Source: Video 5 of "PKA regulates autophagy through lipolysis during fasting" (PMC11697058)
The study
The authors fast Caenorhabditis elegans for short (4 h) or long (8 h) periods and examine stored lipids, free fatty acids, PKA and AMPK signalling and autophagy. They also test how worms behave when autophagy is stimulated during short fasting.

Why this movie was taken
It belongs to the bending-rate assay, in which worms are suspended in M9 buffer and their body movements analysed. The printed label "Hyper" most likely means the "hyperactive autophagy" group: worms given the AMPK activator berberine (100 µM, 1 h) during short-term fasting to induce autophagy. Other groups in the assay include controls and worms treated with the mitochondrial uncoupler FCCP. Single panel, one whole worm, no fluorescent marker described. Strain of this worm, frame interval and scale are not stated; no clock or scale bar is visible in the frames supplied.

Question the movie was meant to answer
How does a worm with this treatment move in liquid, and how often does its body bend?

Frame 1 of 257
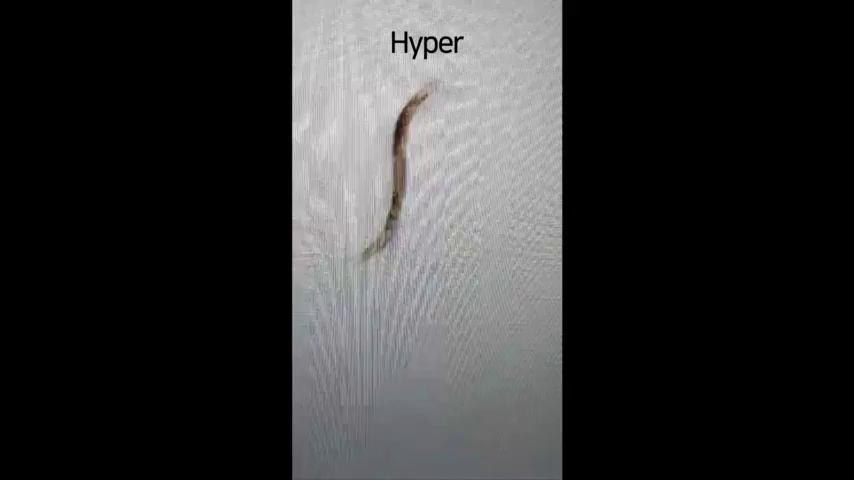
The worm is a single whole animal suspended in buffer, and its swimming tests how well nerve, muscle and energy supply work together. In C. elegans, body-wall muscle runs in dorsal and ventral bands. Cholinergic motor neurons contract one side while GABAergic neurons relax the other, and stretch feedback passes each bend along the body, against a pressurised, elastic body that helps it recoil. In liquid this normally gives fast, alternating, mostly C-shaped bends, at a high ATP cost. During fasting, the intestine, which is also the main fat store, releases lipid as fuel. "Hyper" most likely means that berberine was used to activate AMPK and drive autophagy early in the fast, so the assay asks whether that extra recycling supports or impairs movement.

Here the worm holds a shallow S, its two ends curving to opposite sides of a nearly straight midbody, so opposite sides are probably shortened toward the two ends. That posture could be a bend travelling along the body, a switch between swimming strokes, or a resting pose; one frame cannot separate these. The dark, uneven interior is probably mostly gut contents and granules, but unstained contrast measures neither fat nor autophagy. Neither end can be confidently identified as the head.

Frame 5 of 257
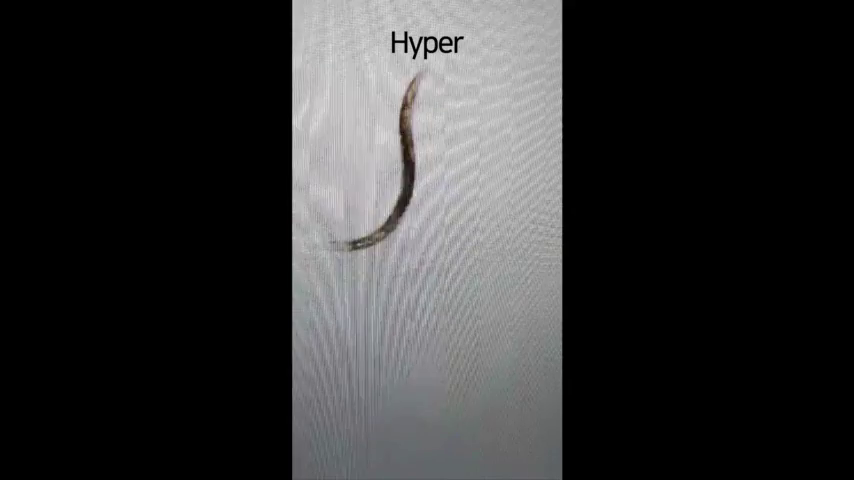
The worm is actively swimming: one bend is building while the opposite one is being released, which rules out the resting pose left open earlier. The lower end's curve has deepened into a broad arc that now takes in the midbody, while the upper end has largely straightened. The crossover between the two bends has shifted toward the upper end, so the S was probably part of a travelling wave as the body moved toward a C-shaped stroke.

Underneath, muscle on the inside of the arc is probably shortening under cholinergic drive while GABAergic neurons relax the outer side. Stretch feedback probably recruits neighbouring segments, and elastic recoil may help the upper end unbend. Forward waves run head to tail, so the lower end may be the head and the finely tapering upper end the tail, but this is tentative.

The muscle clearly has enough energy to bend, but less than one full cycle gives no rate or berberine effect. The darker midbody is probably a recording artefact, not a gut change.

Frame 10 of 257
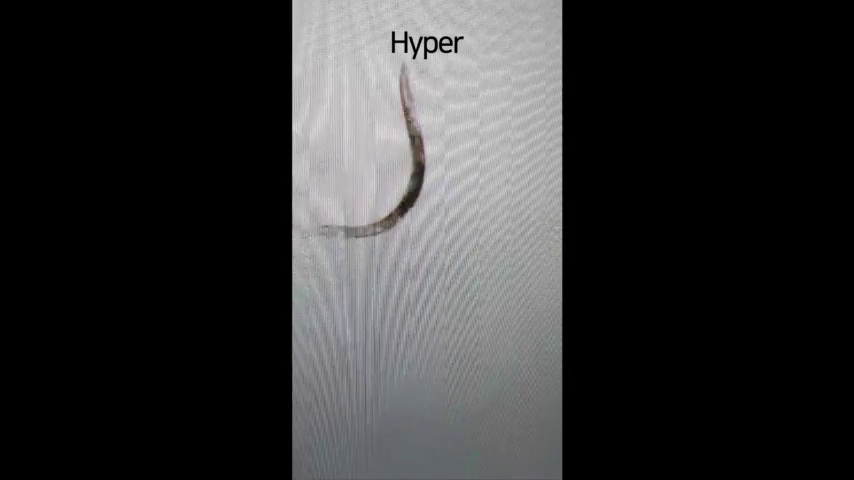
The worm is completing a one-sided swimming stroke: the bend that began in the lower half now takes in the midbody, turning the S into an open, hook-like C. The upper end has swung over and lost nearly all of its opposing curve, so the crossover between bends has moved almost to its tip. This supports a wave travelling from lower to upper end and slightly strengthens the tentative reading of the lower end as the head.

Most body-wall muscle on the inside of the arc is now probably shortened, with the outer side stretched. In other work, stretch feedback to motor neurons and head circuits helps start the opposite bend. The lower end is fairly flat beyond the arc, perhaps early unbending, but no reversal is visible.

The posture holds, jumps, then nearly holds again, probably from repeated video frames rather than muscle pauses. The pale ends probably reflect blurred or blended motion, not tissue change. No bend rate can be read yet.

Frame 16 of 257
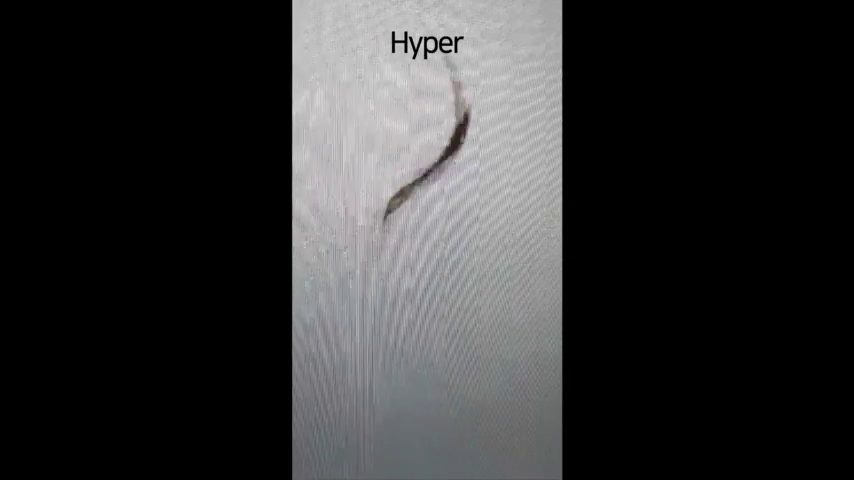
The worm has started the opposite stroke: the lower end has stopped bending with the C and now curves the other way, while the original bend persists farther up the body. The C first became complete as the upper end lost its last opposing curve. The lower third then straightened and its tip turned over, returning the body to an S, roughly the mirror of the opening pose. A new bend starting at one end while the old one moves toward the other strengthens the reading of the lower end as the head.

Probably, head motor circuits have switched drive to the opposite muscle band, with GABAergic inhibition relaxing the previously shortened side and elastic recoil helping it unbend. The midbody has yet to follow, as expected if stretch feedback passes the bend backward.

This is about half a cycle, so alternation works, but without a frame interval or comparison worm it says nothing about berberine's effect. The abrupt thinning and pale upper end are probably blur or frame blending.

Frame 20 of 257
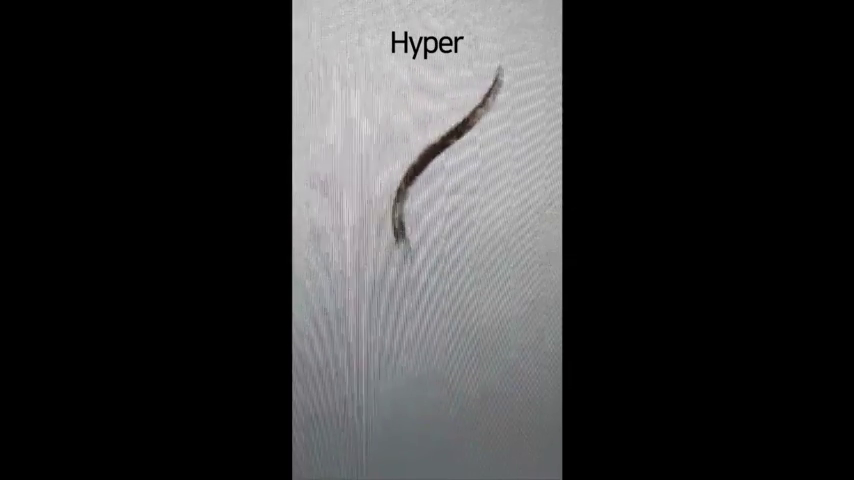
The worm is carrying its second, opposite stroke up the body. The new bend at the presumed head has deepened and now reaches the lower edge of the midbody, while the original bend has been pushed toward the upper end, which has swung outward and kept only a shallow opposing curve. The crossover has moved the same way as in the first stroke. This second pass strengthens the head-at-the-lower-end reading, assuming the worm is swimming forward.

Muscle on the newly concave side is probably shortening in sequence, while GABAergic inhibition and recoil release the old side toward the tail. Most of the change came early, before the posture nearly held; with possible repeated frames, this is not a measurable pause.

The midbody's normal width has returned, so its thinning was an artefact. The paler lower end persists with little motion, so blur may not fully explain it; it may partly be the clear pharyngeal region ahead of the darker intestine. Both bend directions work, but bend rate is still unknown.

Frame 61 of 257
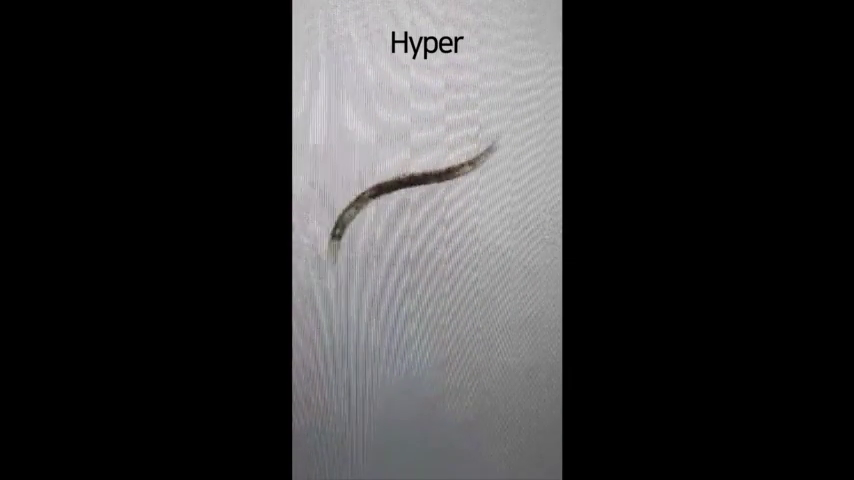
The worm sustains rhythmic swimming in a steady pattern. Having repeated the cycle, it is again near the S phase seen earlier, with a new bend growing at the presumed head while the opposite bend shrinks toward the tail. In the visible cycles, a C on one side gave way to an S, then a deep C on the other side, and each reversal began at the same end. This suggests that head circuits keep switching drive between the muscle bands, with stretch feedback passing each bend backward.

The body lies farther toward the lower end at a similar phase. This supports forward swimming and the head reading, though fluid drift could contribute. The persistently paler front, with the finely tapering opposite end, fits a pharyngeal region ahead of the gut.

A cycle takes about 20 frames. Repeated images recur too regularly to distort that count, but the unknown interval prevents a rate in hertz. The study's control worm, filmed with the same repeat pattern, needs only about 12, so this worm bends slowly. One stroke is about half again as tight as the other. Bends are not fading, so no fatigue is evident, but whether energy, nerve drive or muscle sets the slow pace cannot be seen.

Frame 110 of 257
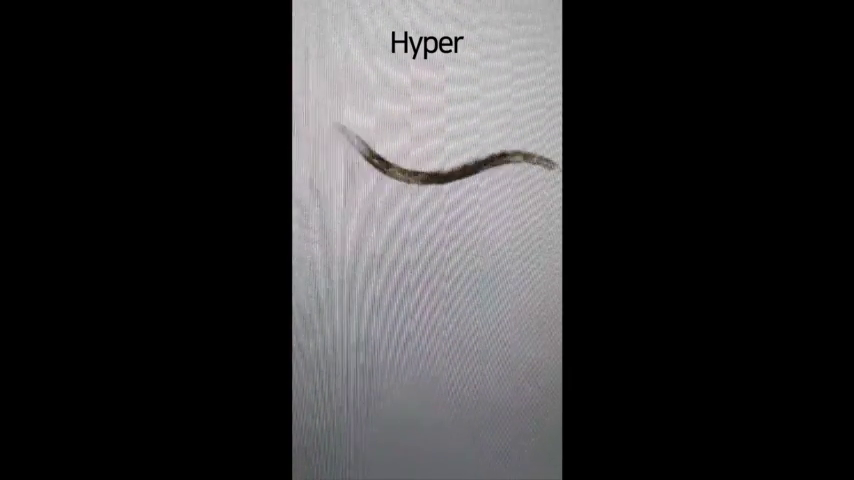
The worm is still swimming in the same rhythm. One cycle takes about 20 to 21 frames, close to the earlier count, with open arcs forming on both sides and S shapes in between. Each new bend still starts at the pale end and travels to the tapered end in every cycle, so this end is probably still the head, with its circuits alternating muscle drive and stretch feedback passing each bend backward. Pausing or failing to follow through toward the tail would suggest fatigue, and neither appears.

The body now lies more level because the worm has turned gradually, its head swinging by about 35 degrees since frame 61 toward the side that bends more tightly. That fits steering by unequal dorsal and ventral drive, though flow could also rotate it. Its middle shifted toward the presumed tail and then crept headward again. As the waves never reversed, fluid flow or stage movement probably caused the tailward shift, so position is weaker evidence for forward swimming than wave direction.

Muscle ATP supply is enough for this pace, probably through mitochondrial fuel use, but whether autophagy contributes cannot be seen here.

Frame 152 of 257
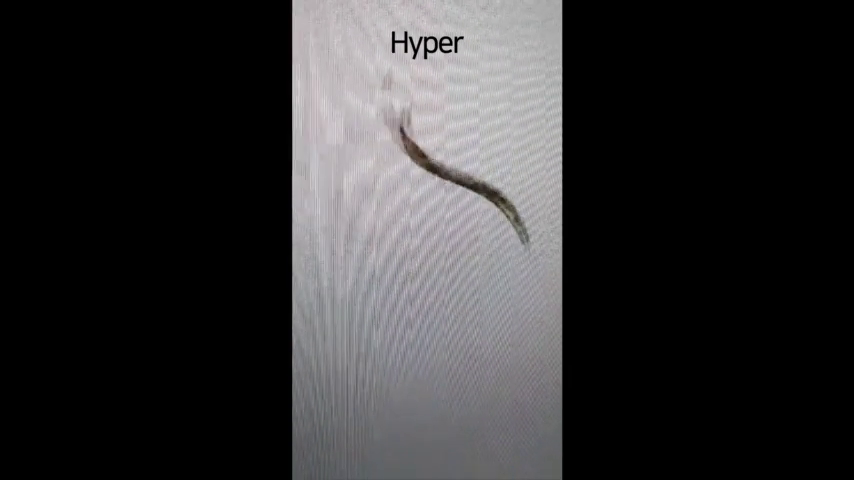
The worm is still swimming, but it is now bending more tightly and turning as it goes. It folds into a deep U on one side, then makes only a shallower arc on the other, with about half the curvature. Cycles lengthen slightly, to about 22 to 23 frames, and the head swings round by about another 40 degrees toward the tightly bent side. A dorsal-ventral bias in motor drive that steers the animal would produce this. In other work, loss of stretch-sensitive channels in head motor neurons makes worms circle ventrally (PMC6010301), so balanced head bending normally keeps a straight course.

Each bend again starts at the pale end and runs to the tapered tail. The clear front now stands out sharply from the dark body through both strokes, as expected where the pharynx meets the intestine, and the opposite end thins to a whip, which strengthens the head reading. The doubled, pale head at this moment is blended motion from its rapid swing.

If the video runs at 30 frames per second, which is unstated, this is about 1.3 to 1.4 cycles per second, near one published value of 1.5 for worms in bulk liquid (PMC2430527). Yet the study's control worm cycles nearly twice as fast per frame, so the absolute figure does not make this pace normal.

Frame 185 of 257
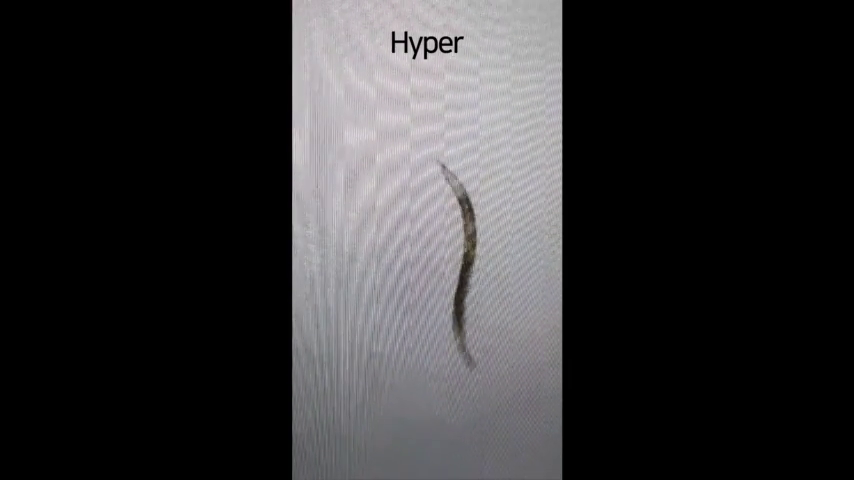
The worm has kept swimming while turning, so that its head now points up the field. The deepest U of the bout formed at about frame 160, and the worm then unfolded into shallower, more equal arcs on both sides with an S between them. The pace recovered from about 23 frames per cycle during the deep bend to about 20 after it. Motor circuits and muscle ATP supply therefore show no progressive decline.

Bends still start at the long pale end, which is the same end that led from the beginning. It can be followed without a break as it swings from lower left round to the top, so the worm rotated and did not switch to backward swimming. The clear front, with its sharp border to the dark gut, tapers gently as a head does, while the trailing end thins to a whip. The swing was toward the side of the deep U, as expected if stronger drive to one muscle band steers the animal, though that remains a guess.

The body also shifted by about 40% of its length in the same direction as the wave, opposite to the expected thrust, so flow or stage movement probably carried it.

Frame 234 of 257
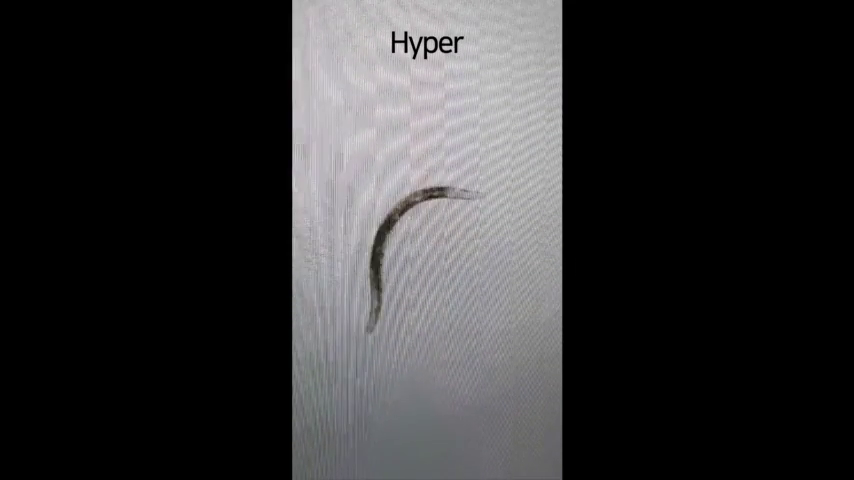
The worm's motor circuits still produce complete alternating strokes, about 19 to 20 frames per cycle, so neither the rhythm nor muscle ATP supply shows visible failure. The body opens into an arc on one side, passes through an S, then bends to the other side before the pale end swings back. Each bend starts at that end and reaches the far end, as at frame 185, so muscle recruitment still passes along the whole body.

Wave direction and anatomy agree: bends begin at the clear front, ahead of its sharp border with the dark gut, and run back along the body, which is forward swimming. Blended motion blurs the fast-swinging tip but not that border.

The arc is again tighter on one side, by about half, the same side as in earlier cycles, and the head has turned about 30 degrees farther toward it. A lasting dorsal-ventral bias in drive would explain both. The body has also moved mostly sideways, so flow or stage movement may contribute. Sustained bending is compatible with working fuel use under berberine, but does not show that autophagy supports it.

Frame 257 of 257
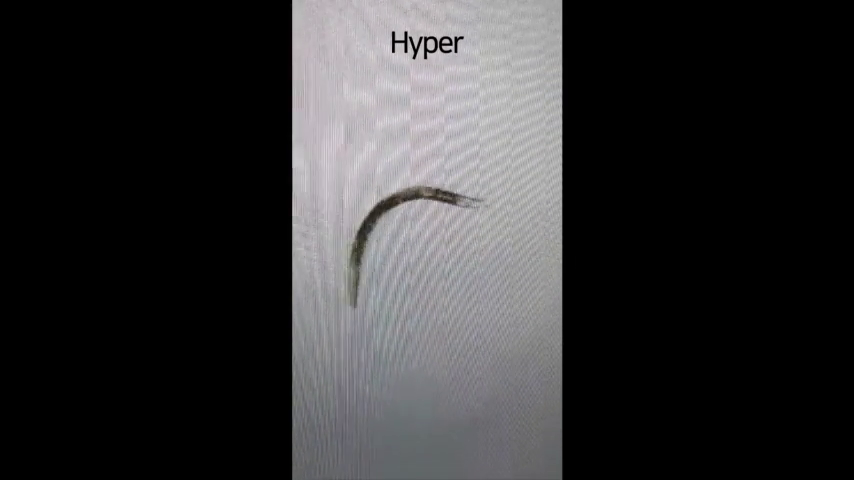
The worm ends the movie still swimming, as its motor circuits drive one more full alternation. The first arc moves back and fades at the far end as the opposite bend starts at the pale leading end. That bend becomes a shallower arc, passes through an S, and gives way to another first-side arc. The cycle takes about 19 to 21 frames, as before, so there is no slowing. Unequal strokes persist, perhaps from biased dorsal-ventral drive.

The trailing end narrows gradually to a point, while the leading end has a sharp clear-to-dark border like that between pharynx and intestine. The worm is therefore most likely still swimming forward, head first, having turned through roughly 165 degrees since the start without changing which end leads.

In every cycle, bends cross the whole body without visible failure, so muscle ATP supply was probably adequate for this slow, steady bout. The study's control worm completes about 12 frames per cycle and bends far more often. Whether berberine-induced autophagy causes the difference requires bend counts from many worms per group.

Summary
C. elegans swims by alternating contraction of dorsal and ventral body-wall muscle. In other work, cholinergic motor neurons drive one side, GABAergic neurons relax the other, and stretch feedback passes each bend along the body. This worm did that in every cycle.

At frames 1-5 one bend grew as the opposite one faded. By frame 10 a C-shaped stroke had formed, and by frames 16-20 the opposite stroke had begun at the same end. The rhythm then continued without a pause to frame 257. Every wave began at the same clear end, probably the head, because a sharp border separates it from the dark gut and the other end thins to a whip. The worm swam forward throughout and never reversed its wave, but its head turned gradually through about 165 degrees. One stroke was deeper than the other, most strongly around frames 137-160, when cycles also lengthened. The rhythm then recovered, so muscle ATP supply was probably adequate for this pace. Fat, AMPK and autophagy were not visible.

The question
Largely answered for this worm. It moves by regular, whole-body alternating bends, passing from C to S to the opposite C. One full cycle takes about 20 frames (range 19-23), or one bend to either side about every 10 frames, giving about 12 cycles in the movie. At 30 frames per second, which is unstated, this would be about 1.5 cycles per second. Repeated images recur every fourth frame and do not distort the count.

The companion movies have the same repeat pattern. The control worm and the worm labelled DR each take about 11.5 frames per cycle, so this worm bends at a little over half their rate. The FCCP worm bends irregularly. One worm per condition, with frame timing assumed equal, cannot show that berberine or autophagy caused the difference.

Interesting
1. The treated worm was slow but not uncoordinated: its waves were complete, unlike those under FCCP. A companion worm labelled Hyper atg-5 RNAi took about 16-17 frames per cycle over its middle part, between this worm and the control. This could mean that excess autophagy slows the rhythm, or that berberine acts on mitochondria, nerve or muscle more directly, or simply that worms differ. Confidence in the rate difference between these movies is high, in the cause low. Bend counts in many worms, with and without atg-5 and AMPK, would decide.

2. The worm turned steadily toward the side of its deeper stroke, fastest around frames 137-180. A dorsal-ventral bias in motor drive could steer it; in other work, losing stretch-sensitive channels in head motor neurons causes ventral circling (PMC6010301). Confidence in the turn is high, in its cause moderate, because flow can also rotate a worm. Calcium imaging of dorsal and ventral muscle would test it.

3. The deepest bends came with the longest cycles, about 22-23 frames, before the rhythm returned to 19-20. If each stroke ends when stretch feedback reaches a threshold, deeper bends should take longer. Confidence is low, with only two such cycles. High-speed curvature recordings, with stretch sensing impaired, could test it.

